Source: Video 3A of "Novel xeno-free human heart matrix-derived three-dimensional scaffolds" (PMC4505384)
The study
The authors make porous 3D scaffolds from decellularized human heart extracellular matrix, using a sacrificial polymer template, seed them with human cardiac cells, and test cell survival and function in them.

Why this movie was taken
It is one of a pair filmed before (3A) and after (3B) isoproterenol, a beta-adrenergic agonist. From file order this should be the untreated, before-drug member; the two share one caption and the frames carry no label, so this is not certain. It shows human iPSC-derived cardiomyocytes (iCell) within a scaffold (about 3 mm wide, 0.3 mm thick, made with 250 µm porogen). Single brightfield view, 40X objective. The cells carry a red fluorescent protein under the Myh6 promoter, but this is not fluorescence imaging; the pink colour is not explained and is not a stated marker. Culture age is not stated for this clip; the related electrode recordings were on day 6. Frame interval and scale are not given. About half the frames are duplicates.

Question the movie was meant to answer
What movement, if any, does the seeded scaffold show in this condition, and with what rate, regularity and extent?

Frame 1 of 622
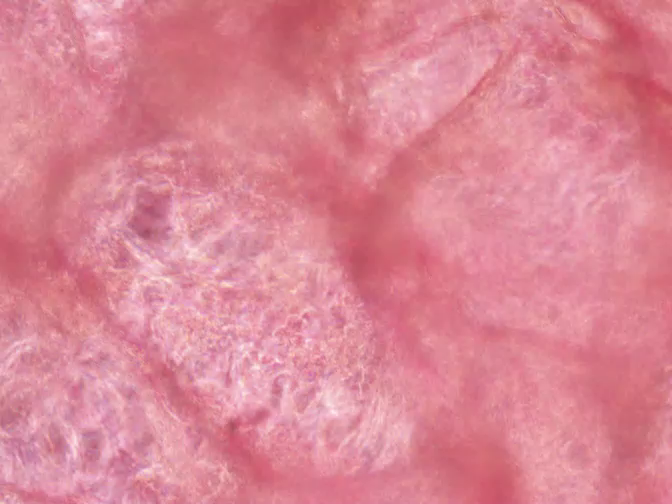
Human iPSC-derived cardiomyocytes are housed here in a porous scaffold of decellularized heart matrix. The sacrificial porogen left rounded cavities, and the dense bands separating the paler, textured compartments are probably the matrix walls between them. The granular, fibrous material within the compartments could be cells, matrix or both, because brightfield contrast alone, blurred by the thickness of the construct, does not separate them and the Myh6 reporter is not being imaged.

Cardiomyocytes of this type are known to beat without a pacemaker. Their immature membranes drift to threshold between beats, helped by pacemaker current and calcium release from internal stores. Each action potential admits calcium, triggers further release and shortens the sarcomeres, and reuptake then relaxes the cell. Gap junctions can pass the impulse from cell to cell, so well-connected cells contract together and tug on the matrix they grip.

This clip, probably the untreated baseline, asks whether such contraction occurs here and how fast, regular and widespread it is. Beta-adrenergic stimulation, tested in the paired clip, would be expected to speed beating through cAMP and protein kinase A. A single frame cannot show whether the cells are contracting, relaxed or quiescent, so it serves only as a positional reference for later displacement.

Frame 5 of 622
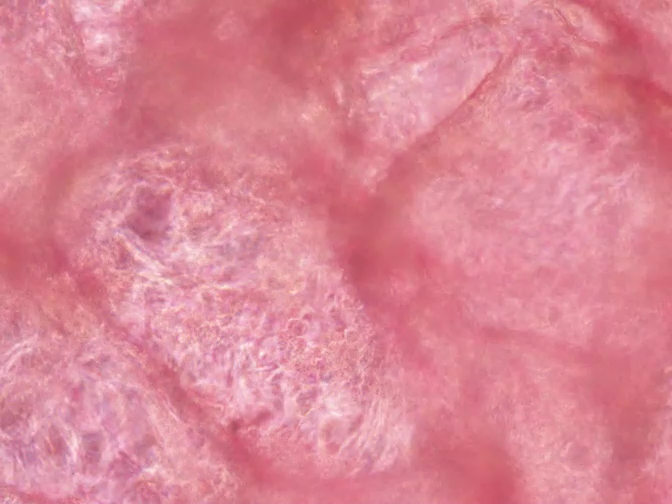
The cardiomyocytes are probably starting a contraction. The granular, fibrous material in the central compartment holds nearly still at first, then abruptly rearranges: fine strands shift and a rounded profile comes into view near the compartment's lower end. The lower wall and its spur begin to move with this material, inward toward the middle of the compartment, while the dense junction on the opposite side shifts slightly the other way. The compartment is already about 1% narrower.

Opposite walls moving toward each other argue against the whole scaffold sliding sideways, and suggest that shortening cells are drawing the walls in through the matrix they grip. The upper wall farther from the compartment and the middles of the neighbouring compartments move far less, so the pull is centred here. Some features may also be carried through the thin focal plane, sharpening as others vanish. No return toward the starting arrangement is visible yet, so neither a complete beat nor a rate can be established.

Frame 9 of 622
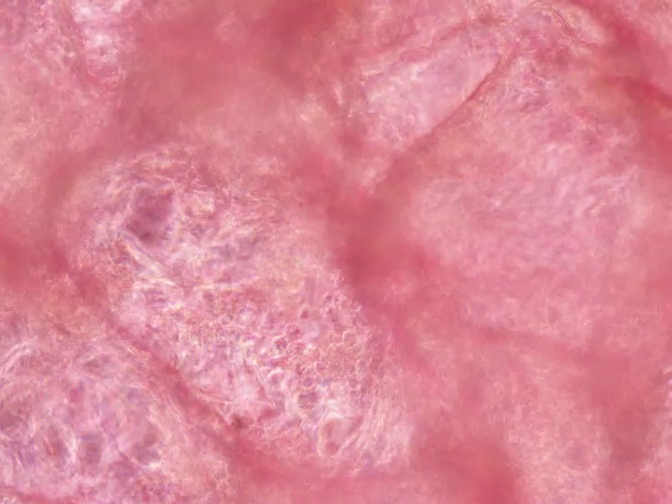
The contraction that probably began earlier is still developing and seems to be nearing its limit. The lower wall and spur are pulled further toward the middle of the central compartment, the dense junction on the far side comes in to meet them, and the compartment is now about 3% narrower than at the start. Rounded, cell-sized profiles in its lower half become crisp and the ring-like profile at its lower end gains a clear outline. Most of this happens early in the interval and then slows, as expected when sarcomere shortening comes into balance with the pull of the stretched matrix.

The contents travel sideways with the lower wall, so this is in-plane shortening and not merely tissue lifted or lowered through focus, although some movement through the focal plane probably adds to the changing outlines. The upper wall farther away stays almost in place, which argues against bulk drift. The rounded profiles could be cells or vesicles. No relaxation is visible yet, so rate and regularity remain unknown.

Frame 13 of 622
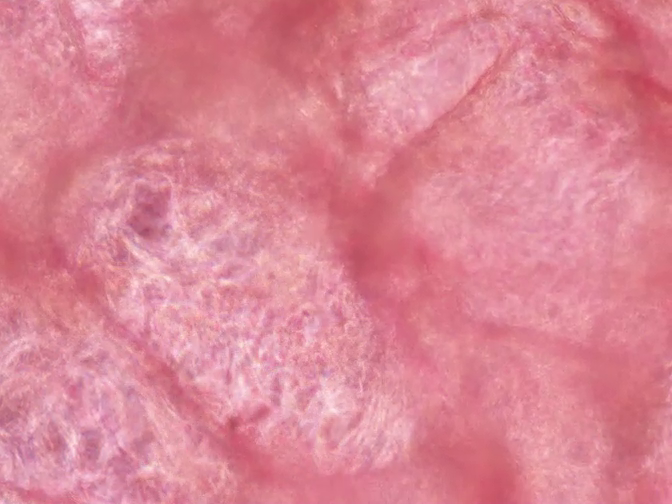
The cardiomyocytes are now relaxing, giving the first sign of return after the contraction. The spur and lower wall move back outward, the rounded profiles in the lower central compartment merge back into granular texture, and the ring-like profile loses its outline. Most of the return is over within the first two frames, so the recoil is about as abrupt as the contraction; only a small remainder is recovered more slowly.

Underneath, calcium is probably being pumped back into internal stores and extruded by sodium-calcium exchange, so cross-bridges detach and the stretched matrix springs back. Calcium decline is known to be slower in iPSC-derived cardiomyocytes than in adult ones (PMC5808345), but at this sampling the mechanical recoil shows no long tail.

The lower wall recoils together with the compartment's contents, whereas the more distant upper wall changes little. A reversal of opposing wall movements fits a beat much better than focus drift. One probable cycle gives no rate or regularity; a second contraction is needed.

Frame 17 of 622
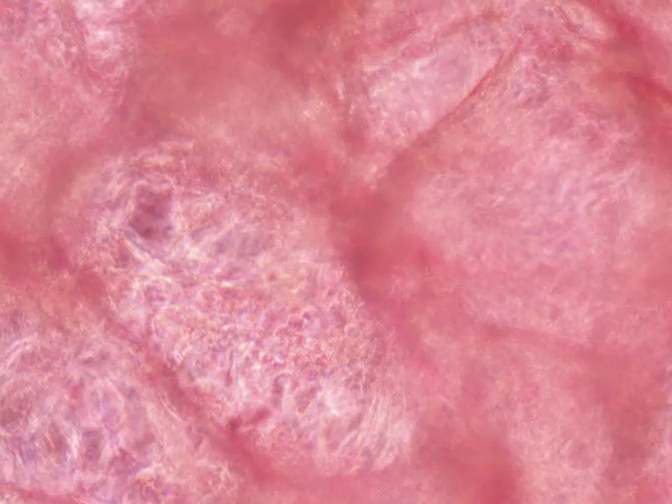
The cardiomyocytes seem to be completing relaxation and settling toward rest. The dark patch and spur of the central compartment hold their positions and outlines, as do the main walls. Only the fine granular texture in the compartment's middle still changes, becoming slightly crisper without clear sideways travel. This modest change fits the last slow recoil of the matrix carrying material through focus, but image compression could sharpen it equally well, so I would not read it as a new contraction.

If this is diastole, cytosolic calcium is probably near its resting level and few cross-bridges remain attached, while pacemaker current and spontaneous calcium release from stores may be depolarizing the membrane toward the next threshold. None of that electrical activity is visible here. The near-stillness after the larger rearrangement supports a discrete beat rather than continuous drift, but without a second contraction neither rate nor regularity can be given.

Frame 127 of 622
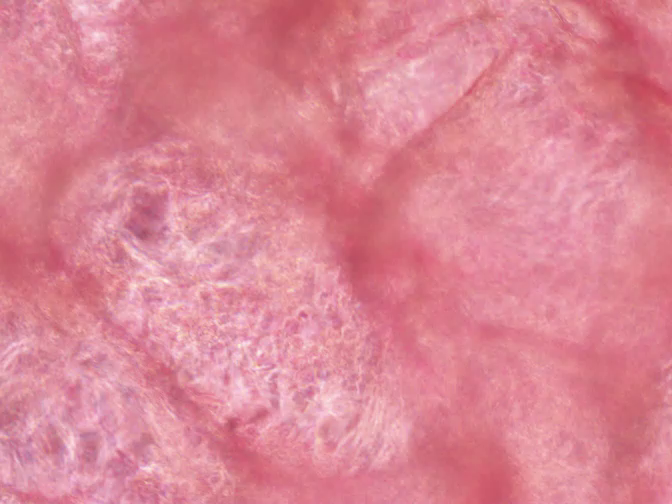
The cardiomyocytes are beating repeatedly and evenly, with seven further contractions in this interval, and the current frame catches the latest one about two-thirds of the way through relaxation. In each beat the contents of the central compartment stay near rest for most of the cycle, then the spur and lower wall are abruptly pulled inward, the far wall comes in to meet them, and all return. This repeats the first beat in the same places and directions, so one-way focus drift is now ruled out.

Successive contractions begin 15 to 17 frames apart, averaging slightly over 16, a spread no larger than the coarse sampling allows. Without the frame interval this cannot become beats per minute.

Between beats, the spur and walls return to the same resting arrangement, suggesting that the matrix recoils elastically without visible remodeling or detachment. The quick pull and long rest fit spontaneous action potentials triggering calcium release, then calcium removal and slow diastolic depolarization, though neither voltage nor calcium is shown.

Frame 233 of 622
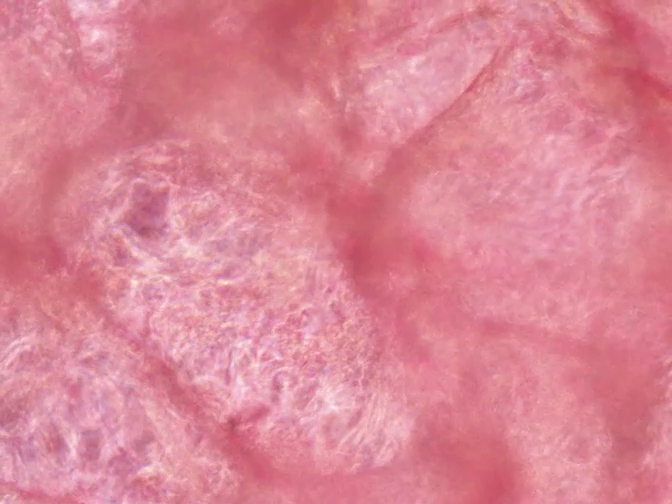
The cardiomyocytes keep beating, adding six more contractions with the same mechanical pattern and no loss of strength. In the latest beat the spur and lower wall are pulled abruptly inward, the tissue briefly holds this contracted arrangement, then recoils within a few frames, and the current frame shows it late in diastole, just before the next beat.

As that recoil ends, around frames 225 to 229, every wall and compartment jumps together by a little over 1% of the view's height. Because all structures move as one, this is most likely a stage or camera disturbance and not a change in the tissue. Relative to each other, the spur and walls return to their resting places, so the cells probably remain attached and the matrix recoils without lasting deformation. Sustained beating also implies that the cells can keep supplying ATP for cross-bridge cycling and calcium reuptake.

The two facing walls of the central compartment move inward together, while movement is weak in the middles of its neighbours. The cycle is still slightly over 16 frames, with no change in pace.

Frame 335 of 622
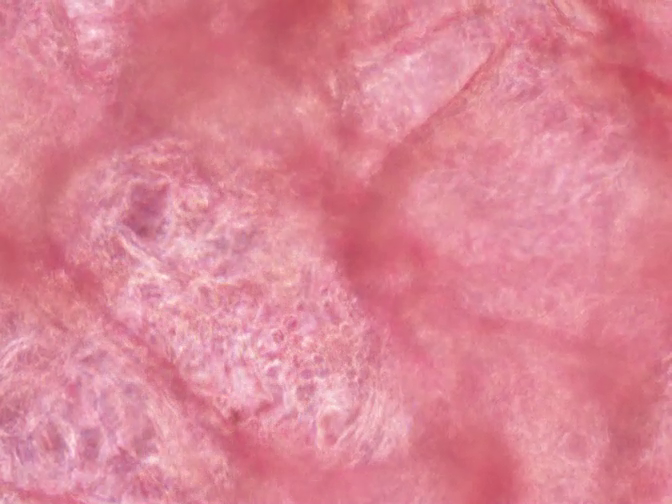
The cardiomyocytes have kept beating through seven more contractions, counting the one the current frame catches as it develops. The central compartment's contents stay near rest, then within a couple of frames the spur and lower wall are pulled inward and the rounded and ring-like profiles sharpen. The preceding contraction began about 16 frames earlier, and each beat in between falls 16 to 17 frames after the last, so the pace is unchanged from earlier in the clip.

Most of the recoil takes only about three frames, and just over half the cycle is spent at rest. That leaves a clear mechanical diastole, during which calcium has probably been largely cleared and the membrane is drifting toward threshold.

The dense junction is drawn toward the central compartment in time with each beat, and the tissue just beyond it follows, but movement fades with distance into the neighbouring compartment. That gradient is what passive pulling would give, although electrical spread to a few weaker cells is not excluded. The same features move from the same resting arrangement, so attachment and matrix recoil seem preserved.

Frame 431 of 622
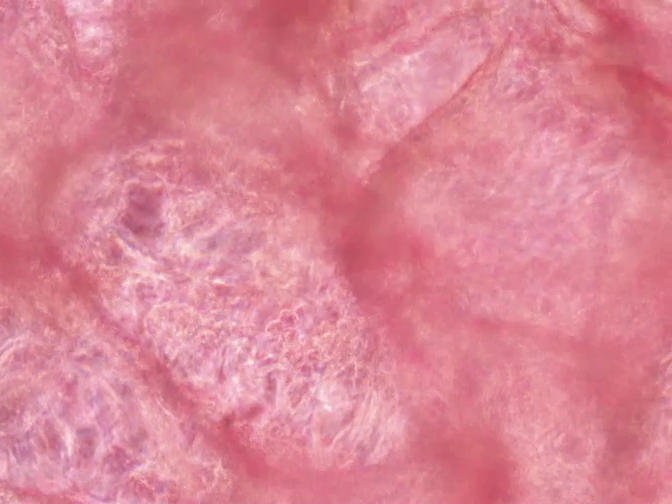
The cardiomyocytes are still beating at an unchanged pace, with five complete beats in this interval, and the current frame shows them in diastole just before another contraction. In the latest beat the spur is pulled inward and the ring-like profile appears within about two frames. The cells hold the contracted arrangement for roughly four frames, then recoil mostly within another two, leaving the tissue near rest for the remainder.

Five cycles separate the latest contraction from the one caught at the previous frame, giving an average slightly over 16 frames. None was skipped, and individual intervals of 15 to 17 frames differ no more than the sampling would produce, so the rhythm is steady.

The brief plateau probably reflects calcium remaining high enough to keep cross-bridges cycling before reuptake dominates. Rounded outlines right of the compartment's centre are also crisp at rest, so inward displacement of the walls marks contraction more reliably than crispness does. The restored spur and wall spacing still suggest elastic matrix recoil.

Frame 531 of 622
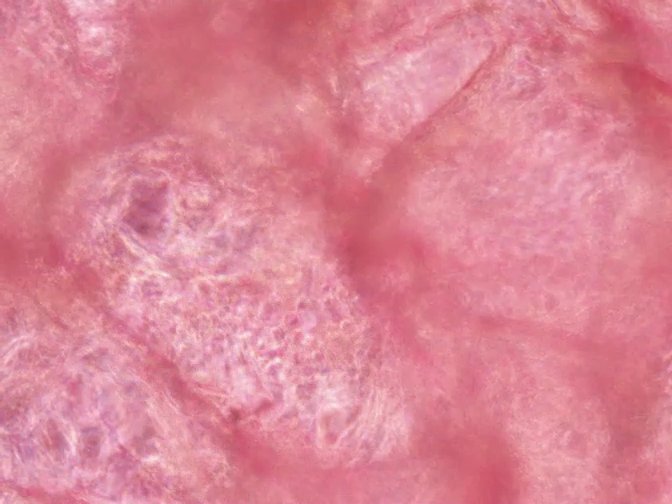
The cardiomyocytes have kept the same beat through seven more contractions, counting the one now developing. The ring-like profile stands out in the preceding contraction, fades within about two frames of its end, stays faint through a long rest, then abruptly returns about 16 frames after it last appeared. No beat is dropped in this interval, and successive intervals stay between about 15.5 and 17 frames, which favours a stable pacemaking rhythm; any finer variation is below the sampling.

As contraction develops the spur stays visible but is pulled inward and thins with the adjoining tissue, while the dark patch shifts hardly at all. The patch therefore lies where the pull is weak, and the lower wall where it is strong. Tissue along the outer side of the lower wall is dragged with it, but the middle of that neighbouring compartment moves little, so force probably reaches across the wall mainly by passive pull, though coupled cells remain possible. Recovery of the same resting arrangement argues against progressive detachment or lasting stretch.

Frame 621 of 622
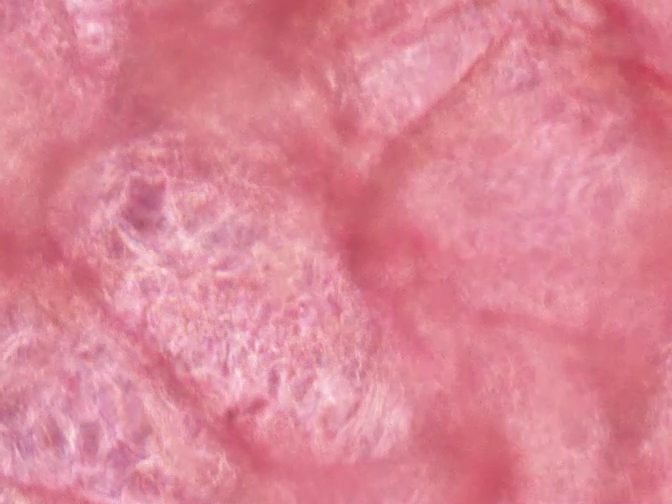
The cardiomyocytes end the clip in diastole after five more complete beats. The tissue lies at rest, then within about two frames the spur thins and is pulled inward while the ring-like profile appears. The contracted arrangement holds for roughly two to four frames, and by about six frames after onset the spur is largely restored, consistent with calcium removal and matrix recoil.

This contraction starts about 80 frames after the one caught at the previous frame, and five cycles of about 16 frames fill that gap with none skipped. The rhythm is therefore regular to within the sampling, which duplicated frames keep coarse.

The compartment still narrows by about 3% with each beat, as strongly as at the start, so the cells show no fatigue. Movement is strongest in the central compartment and weak beyond its walls; whether the neighbours contain weakly contracting cells or are only pulled remains open. The spur and walls return to the same spacing after every beat, which supports sustained, apparently spontaneous beating without visible detachment.

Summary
Human iPSC-derived cardiomyocytes beat within this decellularized heart matrix throughout the clip, with 38 contractions and none skipped. In each, the lower wall and its spur are pulled toward the middle of the central compartment while the dense junction on the far side moves in to meet them, narrowing the compartment by about 3%. Contraction develops within two to three frames, stays near its peak for about three to four, recoils over about three, then gives way to rest for just over half the cycle. In cardiomyocytes, membrane depolarization admits calcium, which triggers store release and sarcomere shortening; in iPSC-derived cells both L-type calcium entry and ryanodine-receptor stores contribute (PMC3069979). Calcium removal and matrix recoil then restore the resting arrangement. Voltage and calcium are not shown here.

The spur and walls return to the same spacing after every beat and the last contractions are as strong as the first, so there is no sign of detachment, remodeling or fatigue. The whole view does drift by roughly 10 pixels, turns by about 1 degree and jumps around frames 225 to 229, but every structure moves as one, which points to the stage or camera.

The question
Largely answered for this field. The scaffold shows repeated, probably spontaneous contraction every 16.4 frames on average. Intervals range from 15 to 17 frames, no wider than the coarse sampling explains, and the first and second halves of the clip agree, so the rhythm is regular to within that limit. Movement is strongest in the central compartment's contents, lower wall and spur, weaker at the junction, and small in the middles of the neighbours and at the dark patch, which explains why the kymograph across the patch shows no clear rhythm. Moving regions follow the same beat with no delay resolved. Without a frame interval there are no beats per minute, and extent beyond this field is unknown. The clip alone cannot show a drug effect. The paired clip beats every 9.6 file frames, but duplicated images differ between the files: counted in distinct images, the cycles are about 8.2 here and 8.0 there, so frame counts alone cannot establish a rate change.

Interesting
First, the central compartment's opposite walls are drawn together and the movement fades with distance beyond them. One strongly contracting group pulling on passive matrix would give this; cells conducting across the walls might also contribute. I am sure of the movement and moderately favour passive pull. Calcium imaging with a gap-junction blocker, then contraction block with blebbistatin, would separate these.

Second, contraction briefly holds before a recoil almost as quick as the onset, and occupies only about a third of the cycle. Calcium decline is known to be slow in these immature cells (PMC5808345), so a stretched, springy matrix may speed the return. My confidence is moderate because each cycle holds only about eight distinct images. Fast simultaneous calcium and displacement imaging, with scaffolds of different stiffness, would test it.

Third, the beat is steady in both timing and strength. This could mean one dominant pacemaking group driving well-coupled neighbours, or a small group that dominates this view. Voltage mapping across several compartments would show whether a wave starts at one site.

